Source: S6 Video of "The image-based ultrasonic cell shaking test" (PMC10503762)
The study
The authors develop a way to apply ultrasonic vibration to living cultured cells and film them meanwhile. Human osteosarcoma MG-63 cells are grown on a transparent PMMA (acrylic) strip inside a PDMS well with culture medium. One end of the strip is glued to a 20 kHz sonotrode, and the strip length is tuned so that it resonates lengthwise.

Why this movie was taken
It is one of several example recordings of cells during excitation, here of a single cell. The cells are unstained; this is greyscale phase-contrast imaging (40x) with pulsed laser light and an ultra-high-speed camera at 500,000 frames per second (2 µs per frame). Sonotrode power is 20% of maximum; one vibration cycle lasts 50 µs. The printed clock runs from 0 to 116 µs. Scale bar 100 µm. The broad rings in the background are stationary interference from the laser and the camera sensor's cover glass, not part of the sample. The paper does not state which position along the strip is filmed.

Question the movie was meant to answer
Does a single cell on the vibrating substrate move or change shape during the recording, and if so where and when?

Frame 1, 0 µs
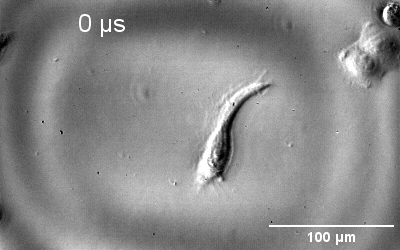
A single MG-63 osteosarcoma cell is spread and attached to the acrylic strip, and it is viable-looking, with no blebs or rounding. It spans about 100 µm: a thick body, probably holding the nucleus, sits at one end and tapers into a long, curved process. Thin fringes along the outer side of the curve and fine spikes around the body are probably lamella and retraction fibres or filopodia, suggesting many contact points. A clump of neighbouring cells and one rounded, probably loosely attached or dividing cell lie apart from it, so this cell is loaded through the substrate and medium rather than through cell-cell junctions.

In adherent cells generally, integrin adhesions couple the plastic to an actin cytoskeleton under tension, while the soft, viscous cytoplasm and stiffer nucleus ride above. The strip's lengthwise oscillation will test whether the whole cell follows its base, or whether the taller body lags and shears. The 116 µs record covers just over two 50 µs cycles, far too short for actin remodelling or migration, so any change would have to be passive mechanics. Small specks, if fixed to the strip, can separate carriage by the substrate from true deformation. One frame shows neither motion nor the phase of the cycle.

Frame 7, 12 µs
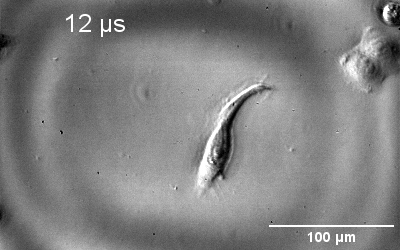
The strip carries the cell's anchored margins about 4 µm toward the thick-body end in 12 µs, while the thick body moves the opposite way, so the cell shears. The body-end spikes and the fine fibres at the process tip shift with the neighbouring clump and two pale specks, suggesting adhesions hold these thin margins to the strip. The internal granules move about 1.7 µm toward the process end: the tip bends more sharply, and the outer-side fringes narrow as if drawn beneath the ridge.

Opposite motion means more than a body that fails to keep up. The sonotrode was already running, so the body is probably still finishing its response to the previous stroke. Inertia, drag from the medium and cytoskeletal compliance could each delay it; at 20 kHz, oscillating flow in water decays within roughly 4 µm of a surface, comparable to cell height.

The strip starts slowly and quickens after about 6 µs, suggesting recording began near a turning point. The dark specks stay fixed, so they probably lie in the optics. One pale speck far from the cell drifts slightly the other way, so it is probably loose or raised above the strip rather than fixed to it.

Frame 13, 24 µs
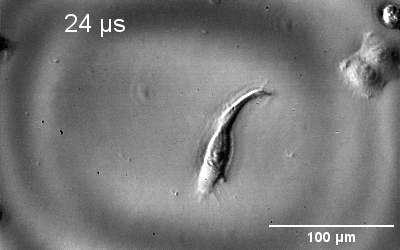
The strip finishes half a cycle with the cell's anchored margins on board, and the taller body reverses and begins to follow late. The fine fibres at the process tip, the body-end spikes, the neighbouring clump and the pale specks fixed to the strip shift a further 4-4.5 µm toward the thick-body end. Most of this occurs by 18 µs, then motion nearly stops by 24 µs. That makes roughly 8 µm between turning points of a 50 µs cycle, and implies a peak acceleration of several thousand g.

The granules turn round near 12 µs and then gain about 1.7 µm, which only returns them to where they began. Strip and body are therefore most offset near 22 µs, by about 8.5 µm relative to 0 µs, slightly more than the strip's own stroke. The process side compresses in outline while the basal spikes emerge farther beyond the body.

The body's turning point comes about 12 µs after the strip's, near a quarter cycle, so this is a phase lag and not simple failure to move. The separate rounded cell shifts only about 0.5 µm, so height or weak basal coupling may delay a cell. No margin visibly detaches, so the adhesions probably hold.

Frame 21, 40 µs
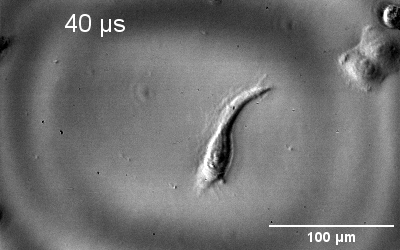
The strip has reversed and carries the cell's anchored margins back toward the process tip, while the taller body keeps moving toward the thick-body end, so the two pass each other and the shear is undone from both sides. The body-end spikes, the fine fibres by the process tip, the neighbouring clump's edge and the pale specks on the strip return about 5 µm. They start slowly after 24 µs and move fastest after about 34 µs, as expected partway through a 50 µs cycle.

The internal granules gain another 1.7 µm and the body spur about 1 µm in the opposite direction. The granules reach their farthest point near 37 µs, about 12 µs after the strip reached its own. Thin lamella reappears along the outer curve, the process loses its sharp tip bend, and the basal spikes retreat toward the body.

The same margins return with the specks, so the adhesions probably held. The rounded cell also moves about 1.6 µm against the strip, so its response too is delayed. The broadly spread clump, by contrast, travels with the strip almost whole, so the lag depends on the cell and is probably greater where a cell is tall. Recovery of outline does not by itself show elastic recoil, because the returning strip would realign base and body even in a viscous cell.

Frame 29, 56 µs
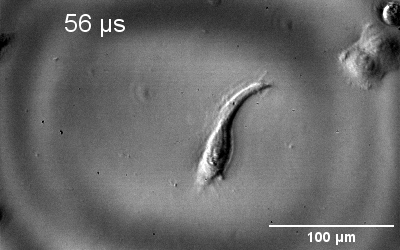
The strip completes its first cycle and turns round again near 50 µs, while the cell's body makes its own delayed return stroke and keeps going after its base has stopped. The tip fibres, body-end spikes and the pale specks on the strip advance another 2.5-3 µm toward the process end, mostly by 46-48 µs. They then pause and by 56 µs have started back by about 1 µm. With the earlier 5 µm, the return stroke matches the 8 µm outward stroke, and no margin visibly detaches.

The granules and body spur travel about 3 µm toward the process end, slowly at first, then fastest around 48-52 µs just as the base is halted; the granules cover more than 1 µm after it has stopped. Base and body are best realigned near 46 µs. By 56 µs they move oppositely: the outer lamella narrows beneath a sharpened ridge and the tip begins to hook, so shear is rebuilding. Momentum, delayed viscous coupling or cytoskeletal recoil could each drive this carry-over.

The rounded cell moves about 2.3 µm the same way, also late, so it too makes a weakened, delayed stroke.

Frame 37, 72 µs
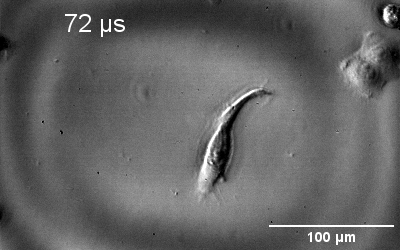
The strip makes its second stroke toward the thick-body end, and the cell repeats its first-cycle response: anchored margins ride along while the taller body first drifts the other way and then begins to follow late. From 56 to 72 µs the tip fibres, body-end spikes, neighbouring clump and the pale specks on the strip shift about 7 µm, fastest near 62-64 µs (roughly 0.5 m/s) and almost stopping by 72 µs, close to the turning point expected near 75 µs.

The granules continue about 0.4 µm toward the process end until near 62 µs, then return about 1.1 µm; they reverse about 12 µs after the strip did, as in the first cycle. The process hooks at its tip, fine fibres emerge on the tip's leading side, the outer lamella narrows beneath the ridge, and the basal spikes extend beyond the body. The rounded cell moves only about 1 µm.

The cell's two anchored ends travel together, so it mainly shears: the process side compresses in outline while the body end lengthens. Positions one cycle apart agree to about 0.1 µm in margins and granules alike, so the adhesions still hold and no lasting slip or stretch has accumulated. The repeat does not separate body inertia from medium drag.

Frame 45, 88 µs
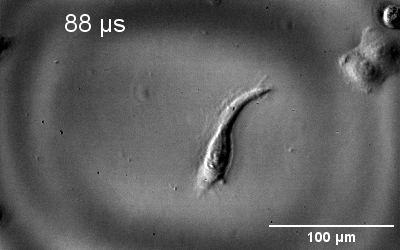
The strip turns around again near 74-76 µs and carries the cell's anchored margins back toward the process tip, while the taller body moves the other way, so the second-cycle shear is undone from both sides. The pale specks on the strip, the clump's near edge and the fine fibres by the process tip return about 4 µm, slowly until about 80 µs and fastest after 82 µs, matching the first return one cycle earlier.

The granules advance about 2.4 µm and the body spur about 1.7 µm toward the thick-body end, and the granules crest near 87 µs, about 12 µs after the strip. This mirrors the late carry-over seen near 50 µs. The rounded cell makes a similar delayed shift of about 1.7 µm. The process tip loses its hook, lamella reappears along the outer curve as the ridge's bright flank softens, probably because that flank slopes more gently, and the basal spikes retreat toward the body.

The fibres and margins move with the specks again, so adhesions probably still hold. Because the body lags by about a quarter cycle, its own motion helps restore the outline before the strip has returned. Realignment by the strip and cytoskeletal recoil remain indistinguishable.

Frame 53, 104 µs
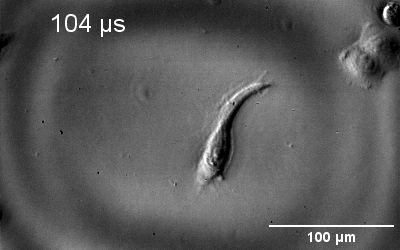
The strip finishes its second full cycle, and the cell's tall body makes another delayed stroke toward the process end, still moving once its anchored margins have stopped. The tip fibres, body-end spikes and the pale specks on the strip travel another 3.5-4 µm that way, mostly by 96 µs, then stall near 98-100 µs. With the earlier return of about 4 µm, the return stroke matches the 8 µm seen one cycle before.

The granules move about 2.7 µm, roughly half before 98 µs and half after, and the body spur about 3.2 µm; the rounded cell shifts about 2.4 µm. Base and body are best realigned near 96 µs. By 104 µs the ridge's bright flank is sharpening and the outer lamella narrowing, so shear is rebuilding while the base has hardly left its turning point, chiefly because the body is still travelling.

The delay repeats cycle after cycle, so it is a steady phase lag. It also grows inward: near zero at the spikes and fringes, about 6-8 µs along the process ridge, and about 12 µs in the thick body. Shear momentum diffusing upward from the strip would produce a smaller and later motion with height, so cytoskeletal recoil is possible but not required. The margins still track the specks, with no visible detachment.

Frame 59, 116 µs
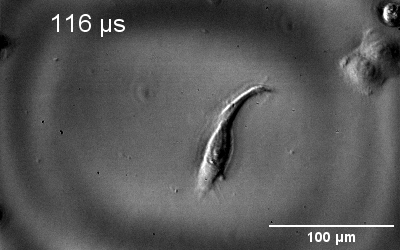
The strip makes its third stroke toward the thick-body end, and the cell shears as in the first two cycles. The pale specks on the strip, the clump's edge and the body-end spikes travel about 5 µm and the tip fibres about 4.5 µm, slowly until about 108 µs and fastest from about 110 µs, so the record ends near mid-stroke. The granules drift under 1 µm toward the process end and turn round near 112 µs, again about 12 µs after the strip; the body spur and the rounded cell end nearly where they began the interval, close to their own turning points.

The ridge sharpens over a narrowed lamella, the tip begins to hook, and spikes extend beyond the body. This near-stillness is the turn of a stroke, since the body oscillates about 3.6 µm peak to peak, a little under half the strip's 8.2 µm. It therefore neither rides rigidly with the strip nor stays still like distant fluid. A simple viscous layer giving that reduction would lag by only about 6-7 µs, so the body's own mass and cytoskeletal elasticity probably contribute.

Over two-plus cycles, deformation is cyclic, without visible detachment or net migration. Subtler membrane or cytoskeletal damage, and later responses, remain untested here.

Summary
Adhesions couple this MG-63 cell's thin margins to the acrylic strip, while its taller body answers each 20 kHz stroke with a smaller motion about a quarter cycle late, so the cell shears between base and top. From 0 to 25 µs the strip carries the tip fibres, basal spikes, neighbouring clump and the pale specks fixed to it about 8 µm toward the thick-body end. The granules first move 1.7 µm the opposite way, then return, and crest only near 37 µs when the strip is already going back. The strip turns near 50, 75 and 100 µs and is near mid-stroke at 116 µs; the granules turn about 12 µs after each reversal they are seen to follow. Base and body are most offset near 22 and 72 µs, when the process hooks, the lamella narrows beneath the ridge and the spikes extend beyond the body, and best realigned near 46 and 96 µs. Such strains recur too fast for actin remodelling, so the response is probably passive. Viscous coupling, inertia and cytoskeletal elasticity could each contribute.

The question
Yes. The cell moves and changes shape, cyclically. Its anchored margins oscillate about 8 µm peak to peak with the strip; the granules and body oscillate about 3.6-4 µm, some 9-12 µs later, so for part of each stroke they move against the strip. Shape change is greatest at the process tip, outer lamella and body-end spikes; comparing 22 with 46 µs, or 72 with 96 µs, shows it best. Positions one cycle apart agree to about 0.1 µm, so no net migration, slip or lasting stretch is visible. The movie answers this clearly for motion and visible shape. It answers only partly how much is true deformation, because relief contrast may exaggerate changes at edges and height is not measured.

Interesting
1. The lag grows from near zero at the margins to about 6-8 µs on the process ridge and 12 µs in the body. A pale speck far from the cell, probably raised above the strip, moves a third as far as the strip and 8.5 µs late, close to what water's oscillating boundary layer would give; the cell body lags more than its amplitude would predict that way, so its elasticity and mass probably matter. I am confident of the lag, less of its cause. In HeLa cells the shear modulus is both elastic and viscous up to 10 kHz and actin disruption changes it little (PMC10209042), so varying drive frequency and medium viscosity, with beads at known heights, would test this better than actin drugs alone.

2. The rounded cell moves only about 2-3 µm, roughly 7-12 µs late, while the spread clump follows the strip almost fully within about 3 µs. Greater height or weak adhesion could isolate the rounded cell. Confidence is moderate, from one cell cut by the frame edge. Filming many rounded and spread cells, with height maps and paxillin-GFP, would test this.

3. Fine spikes and margins stay with the specks through several thousand g, so their adhesions probably hold while the cell shears above them. In the study's scratch recording (S1) a cell tip also moves in step with a scratch in the plastic, supporting firm attachment. Strain may concentrate just above these contacts, perhaps loading integrins or mechanosensitive channels; this is a guess. Calcium imaging, membrane-leak dyes and longer exposures, with channel blockers, would show whether the cell senses or is injured by it.

